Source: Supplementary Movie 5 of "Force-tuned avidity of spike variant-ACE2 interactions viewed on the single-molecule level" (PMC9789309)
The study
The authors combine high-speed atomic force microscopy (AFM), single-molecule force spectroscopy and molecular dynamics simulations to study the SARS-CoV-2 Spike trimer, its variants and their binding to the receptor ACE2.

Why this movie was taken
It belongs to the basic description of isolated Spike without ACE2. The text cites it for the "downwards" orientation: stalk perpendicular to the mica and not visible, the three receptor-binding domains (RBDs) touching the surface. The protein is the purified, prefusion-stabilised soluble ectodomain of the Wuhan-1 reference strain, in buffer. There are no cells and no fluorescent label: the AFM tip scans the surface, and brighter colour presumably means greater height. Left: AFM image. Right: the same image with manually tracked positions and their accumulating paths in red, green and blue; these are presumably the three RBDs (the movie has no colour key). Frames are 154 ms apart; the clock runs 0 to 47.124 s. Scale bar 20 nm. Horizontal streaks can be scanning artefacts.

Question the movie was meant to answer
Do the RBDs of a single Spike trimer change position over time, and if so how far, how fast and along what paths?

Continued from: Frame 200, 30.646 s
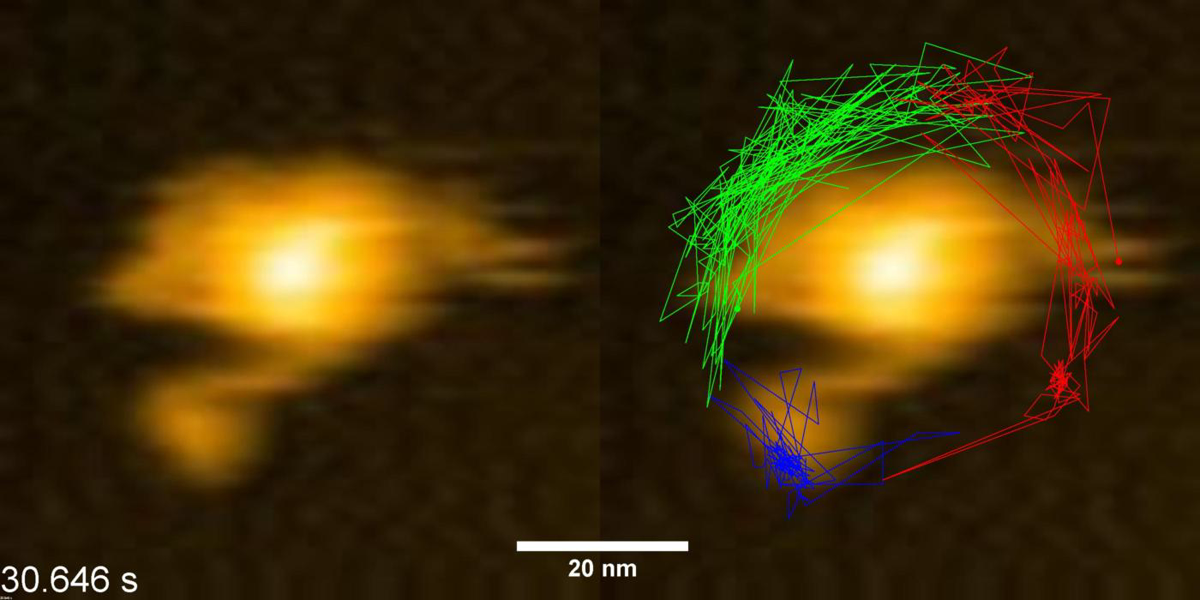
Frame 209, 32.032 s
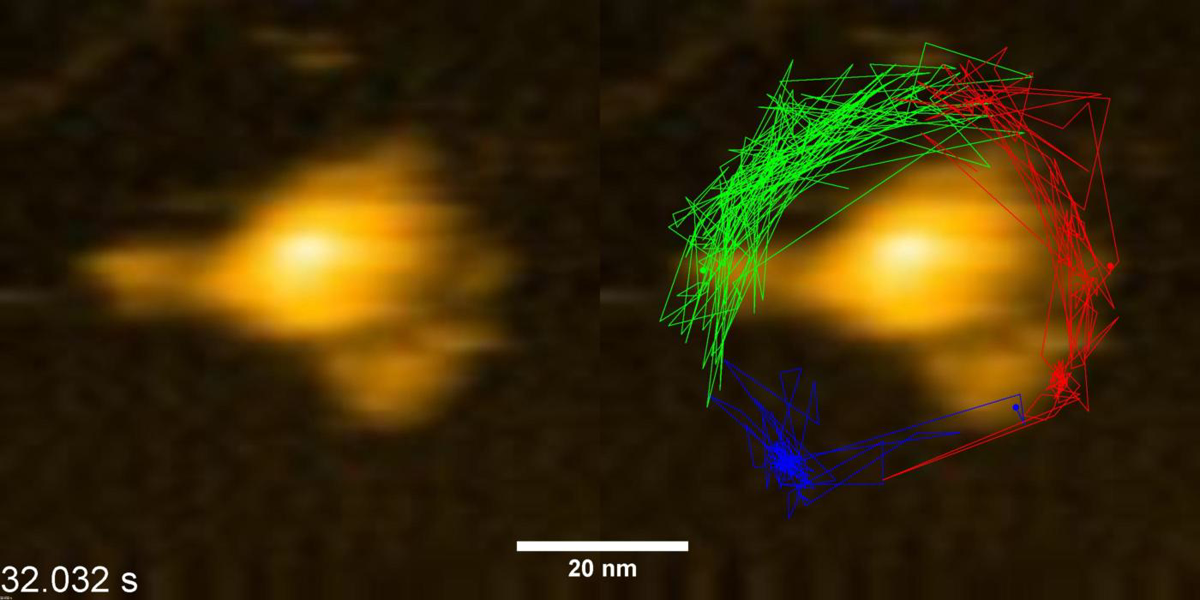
The trimer's most strongly held RBD leaves its favoured site again, in its largest tracked swing yet. It holds that site for about 0.8 s, becomes a thin, streaky lobe at 31.6 s, probably as its mica contact gives way during the scan, and by 31.7 s the site is empty. Its track now lies about 29 nm away, some 70° around the head and 20-22 nm from the core, and stays within 2-3 nm to 32.0 s.

That landing place is only about 6 nm from the former anchor of the RBD that broke loose at 17 s. That RBD had itself returned within about 2 nm of the anchor at 31.1 s, as a distinct lobe, before swinging away at 31.4 s. Different RBDs may share one good mica contact, but swapped tracks are an equally serious alternative: the RBD now tracked on the flank shows only faintly there.

The originally mobile RBD crosses to the top of the head and back in single tracked steps of 36 nm at 31.0 s and 31 nm at 31.3 s, too far to follow at this frame interval, and ends on a thin arm about 24 nm out. Additional protrusions appear opposite the held site at 31.4-31.6 s, so an untracked S1 part remains possible.

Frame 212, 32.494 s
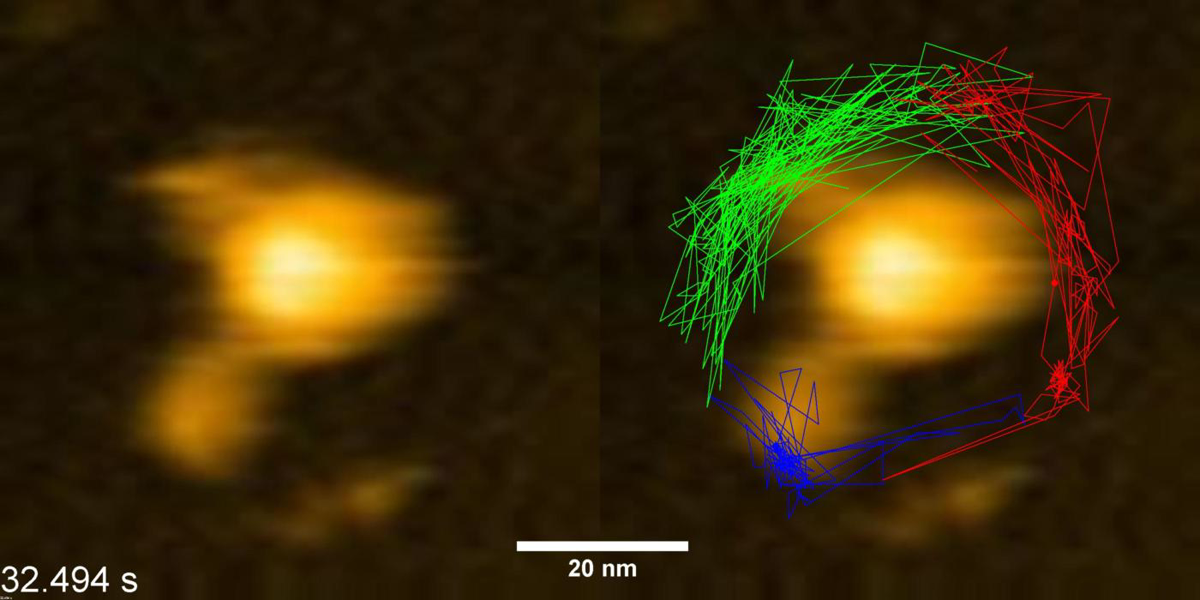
The trimer's most strongly held RBD swings back to its favoured side, so its largest excursion also proves reversible. It stays on the opposite flank until 32.2 s, where its lobe shrinks. By 32.3 s that flank is empty and a lobe lies about 26 nm away, its track within 1-2 nm of the old site. It is still there, bridged to the head, at 32.5 s. A stay of about 0.5 s away, against some 20 s at the favoured site earlier, suggests the second contact holds this RBD more weakly. One lobe vanishing as the other appears favours a single moving domain. Swapped tracks remain possible, because the RBD that broke loose at 17 s is tracked only along the head's margin, about 18 nm out.

The originally mobile RBD's arm shows two tips at 32.2 s, probably because it moved during the scan, then lies about 11 nm further along its flank. The core shifts about 3 nm. A streaky, detached patch appears at 32.5 s, 27 nm out with no visible bridge; a loose particle or a moving S1 part would both fit.

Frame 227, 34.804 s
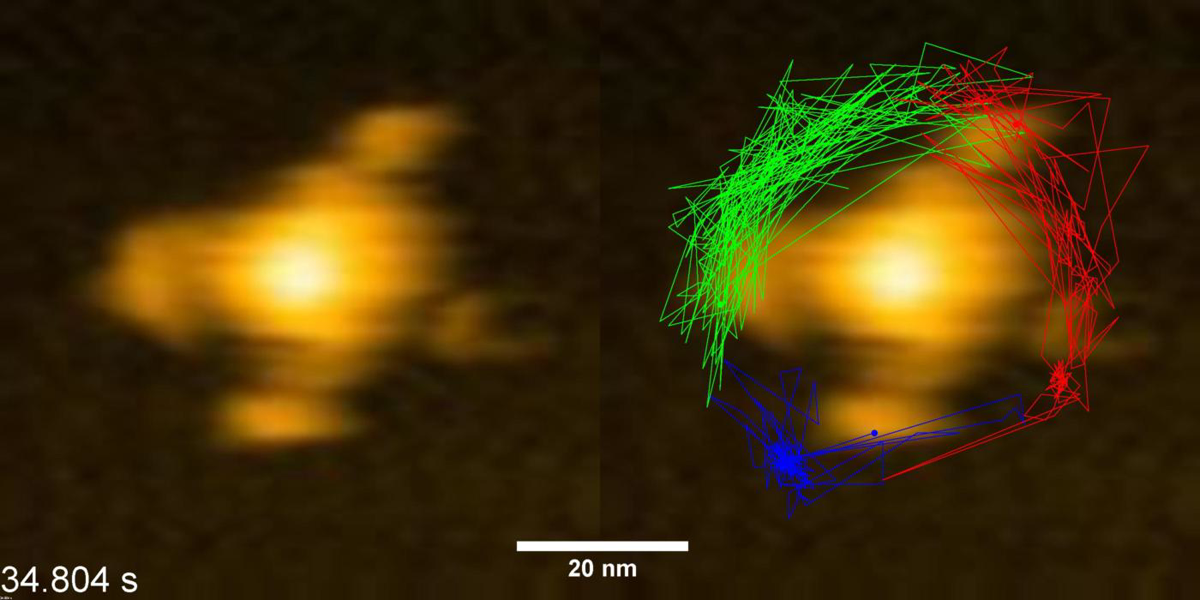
The trimer's most strongly held RBD stays on its favoured site for about 2 s, then lets go again while the other two keep swinging. Its lobe is in place until 34.6 s; by 34.8 s it lies about 11 nm away, drawn in to roughly 19 nm from a core that has barely shifted. This resembles its earlier inward detours, so its tether probably folds as it swings.

The originally mobile RBD reaches the held domain's side by 33.4-33.6 s, shows only as a short shoulder higher up at 34.5 s, then returns within about 5 nm. The RBD that broke loose at 17 s swings to the upper flank, after a brief tracked step some 33 nm out at 34.3 s, its farthest yet. From 34.5 to 34.8 s all three move the same way around the core, but by about 15-45°, so shared rotation may contribute without explaining everything.

Extra protein recurs: a detached patch at 33.3 s, a forked flank at 34.5 s and a fourth feature at 34.8 s. An untracked S1 part or loose particle would fit.

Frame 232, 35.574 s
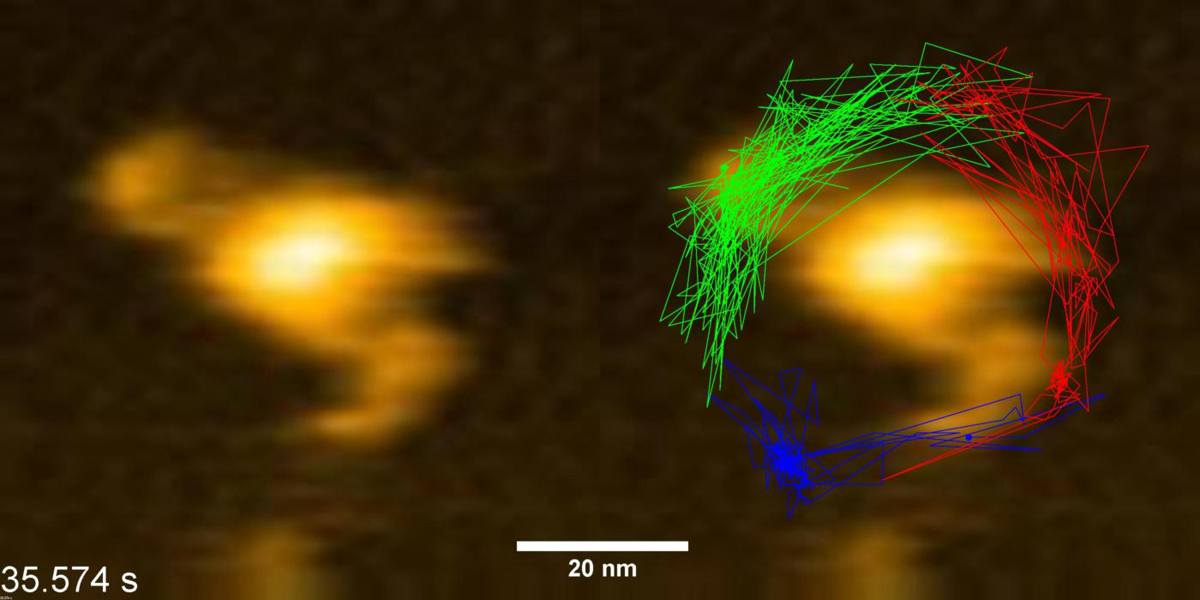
The trimer's most strongly held RBD now stays away from its favoured site, which is empty throughout. I likened its 34.8 s step to an inward detour, but it proved the start of a longer departure. The domain swings about 20 nm further by 35.0 s and reaches 27-29 nm from the core, within about 6 nm of the former anchor of the RBD that broke loose at 17 s, by 35.3 s. It then moves partway back, ending about 22 nm short of its own site. A backward step at 35.1 s is uncertain because two patches lie there and tracking may have switched between them.

At 35.6 s a hooked arm joins this RBD to the head, probably a flexible S1 linkage, though motion during the scan could draw such a shape. As it departs, the other two lobes move the opposite way around the core, so shared rotation cannot explain the swing. The originally mobile RBD then rocks along its flank.

A detached patch recedes from about 30 to 36 nm without a bridge, so this one is more likely a loose particle.

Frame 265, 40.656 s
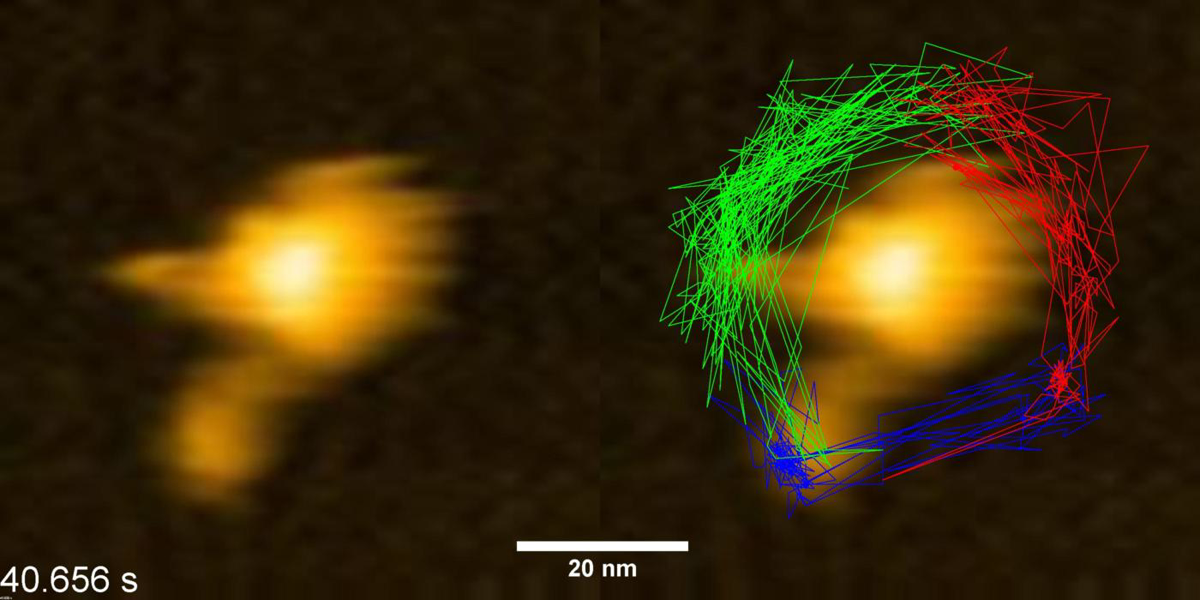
The trimer's most strongly held RBD lingers near the other RBD's former anchor, while the originally mobile RBD visits the vacant favoured site again and again. A lobe stands near that site on the mobile RBD's track at 36.5-36.7, 37.1, 38.2-38.3, 38.7 and 39.4 s, each time for only one or two frames, often with a second lobe near the former anchor. At 38.2 s the pair is clearest, with each tracked tip 3-4 nm from its site and about 26 nm from the core. If the tracks are right, different RBDs can use the same sticky patches, so the mica contributes more to the preference than one domain's tether alone; swapped identities remain a serious alternative.

Between visits the mobile RBD goes back to its flank, as at 38.8 and 39.6-39.7 s, when it appears as a thin arm and the site is empty. A lobe assigned to the usual occupant reappears there at 39.1-39.3 s but is gone again at 39.6 s, and both lower lobes are out at 39.9 s. By 40.5 s the opposite lobe has disappeared and one stands at the favoured site through 40.7 s, probably the usual occupant back some 6 s after it left. The core has moved under 2 nm, so tethered swinging still fits. The third RBD stays around the upper head, often indistinct, and a detached patch beyond it at 37.1-39.3 s cannot be assigned.

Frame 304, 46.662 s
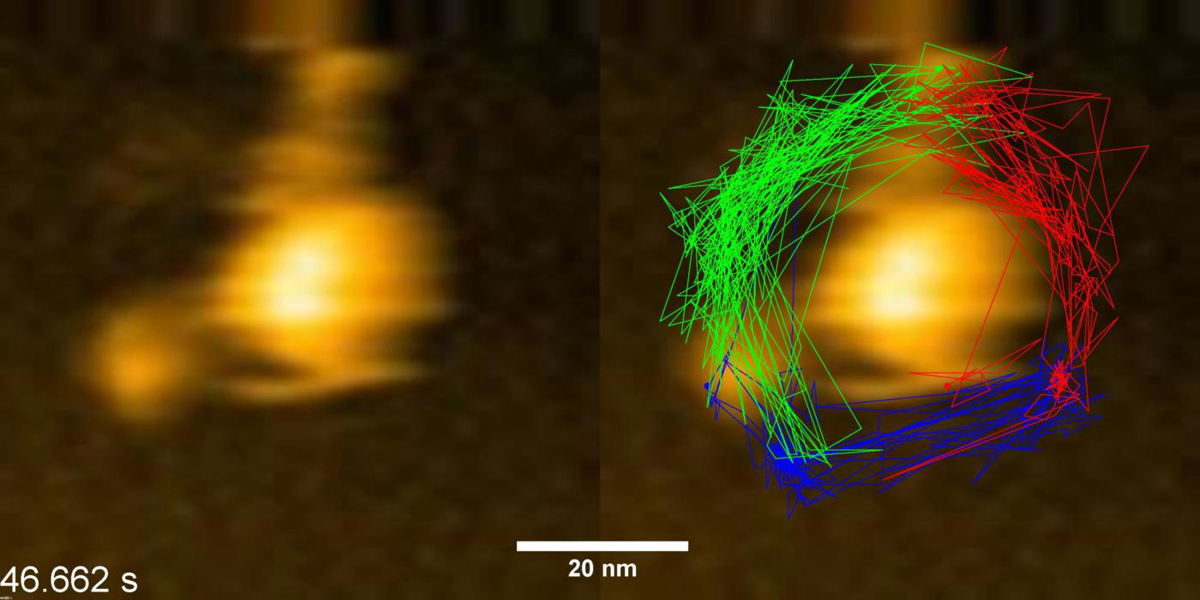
The trimer's RBDs keep switching between the same two sites, and one then rests at a site outside its usual range. The usual occupant keeps the favoured site until 41.3 s. At 41.4 s the site is empty, a thin oblique trail spans part of the gap below the head, and its track lies some 32 nm away, within about 3 nm of the opposite former anchor. It stays mostly on that side until 44.4 s, while the originally mobile RBD is tracked at the favoured site at 42.2 and 43.0-43.1 s, when two lobes stand side by side below the head. A lobe is back at the favoured site at 44.5 s, a trail spans the gap at 44.7 s, and the lobe is there again at 45.0-45.1 s. A domain crossing during the scan could draw such trails, so one RBD probably shuttles between the two contacts, though a break through the head shows that the 44.7 s scan was disturbed.

By 45.3 s a lobe lies about 12 nm around from the favoured site and still some 25 nm from a nearly stationary core. Apart from one 5 nm shift it stays within 2-3 nm to 46.7 s, probably held by another reversible mica contact. This spot lies in the originally mobile RBD's arc, which reached it at 22.8-24.3 s, but the lobe is assigned to the usual occupant of the favoured site. In the same frame the third track jumps about 24 nm from the upper head to beneath it, where only thin streaks show about 15 nm out. By 46.7 s the originally mobile RBD is tracked above the head, in streaky material. Compared with 40.7 s, the tracks have shifted the same way around, so partial whole-trimer rotation or swapped identities remain possible.

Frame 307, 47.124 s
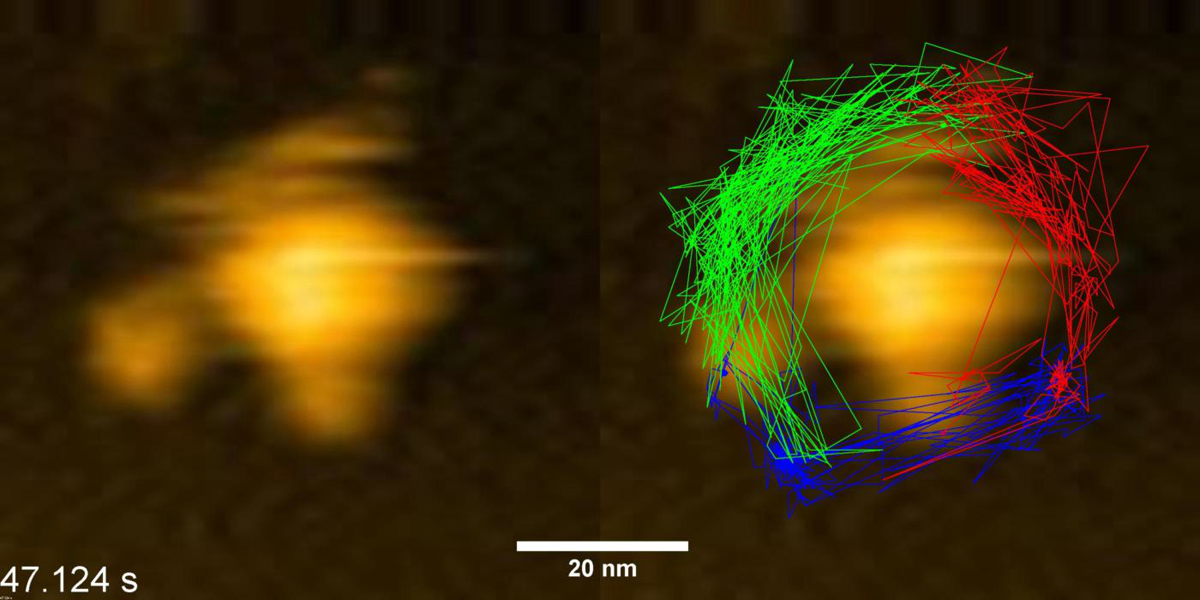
The trimer ends the movie as it has behaved throughout: one RBD rests on the mica while the other two keep moving around a nearly stationary core. The resting domain stays at its new site, shifting only about 2 nm. Beneath the head, a thin streak becomes a rounded lobe by 47.1 s, about 15 nm from the core. The RBD that broke loose at 17 s is tracked at its tip, so it has probably slowed enough to be imaged. Above, the tall column is gone by 46.8 s, leaving a short shoulder and then a streaky arm, probably the originally mobile RBD moving during the scan.

Over 47 s the tracks form a ring with dense patches, mostly 18-27 nm from the core, which fits thermal swinging on flexible S1 tethers between reversible mica contacts. Tracked positions move about 7 nm per frame on average, or 45 nm/s, close to the 48 nm/s reported for tracked Wuhan-1 Spike in other work [PMC13528683]. Long jumps join successive frames, so real routes and speeds remain undersampled, and identities uncertain. Such reach might help Spike search for ACE2, but that is not tested here.

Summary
A prefusion-stabilised Spike trimer sits inverted on mica, presumably with its RBDs against the surface. Its core shifts only a few nanometres, while three lobes, probably the RBDs with parts of S1, swing around it, mostly 18-27 nm out. No energy source is needed: thermal motion on flexible tethers, interrupted by reversible contacts, probably with the mica, explains most of what we see.

By about 3 s one RBD had swung 27 nm and settled, a second held near its starting place, and the third kept sweeping. The settled RBD broke loose at about 17.1 s and afterwards lingered anywhere for only 1-2 s at a time. The most strongly held RBD released at 23.9 s, returned by 24.3 s, and then alternated between holding and excursions, some folded inward (30.5 s) and some long swings (31.7 s). From 34.8 s it was tracked mostly near the opposite site, with returns at 40.5-41.3 and 44.5-45.1 s, while the originally mobile RBD repeatedly visited the vacant site. From 45.3 s to the end it rested at a new site, while the other two kept moving.

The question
Yes, in part. The lobes clearly change position independently of the core: compare 0, 22.176, 30.184, 34.804 and 47.124 s. Held domains fluctuate by about 1-3 nm. The mobile one steps about 10 nm per frame on average and occasionally more than 30 nm. Over all three tracks this averages about 45 nm/s (roughly 72 nm/s for the most mobile domain), close to the 48 nm/s reported for Wuhan-1 Spike in later work [PMC13528683]; the largest single steps would mean about 0.2 µm/s. Real speeds and routes are undersampled at 154 ms. The paths are arcs with repeated returns, which together form a ring with dense patches.

Which RBD took which path is less certain. Lobes merge (22.2 s), blur during the scan or outnumber the tracks (6-12 s, 34.8 s), and identities may swap (31.7, 38.2, 45.3 s). The frames do not show RBD up-down state.

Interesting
1. Reusable resting sites. One site held a domain for about 20 s with only brief breaks and was reoccupied repeatedly; two RBDs may have used the same sites (31.7, 36.5-39.4, 43.0 s). Surface chemistry may therefore set the dwell times. I am confident about reoccupation, but not about sharing. Test: compare dwell times across salts, surfaces and tip forces, labelling one protomer.

2. Long reach at nearly constant radius. Other tracked Wuhan-1 trimers reach about 21 nm, against about 5 nm for RBD-up cryo-EM structures, and the authors suggest that surface contact lets RBDs extend further [PMC13528683]. This exceeds the RBD hinge, suggesting that S1 splays or swings as a larger unit. Confidence is moderate, because adhesion, tip broadening and scanning force could contribute. A purely surface-driven opening is less likely, since an N234Q mutant that favours the all-down state is reported to stay closed on mica [PMC13528683]. Test: image disulfide-locked "all-down" trimers the same way, and vary force and scan direction.

3. A fourth feature. From 6 to 12 s a lobe about 23 nm from the core stays in one place while three other lobes are visible, and similar features recur later (30.184, 34.804 s). It could be an N-terminal domain; a patch receding to 36 nm looks more like a loose particle. I am fairly confident that more than three features are present, but not about their identity. Test: add Fab fragments specific for the N-terminal domain or RBD, and image at lower protein density.

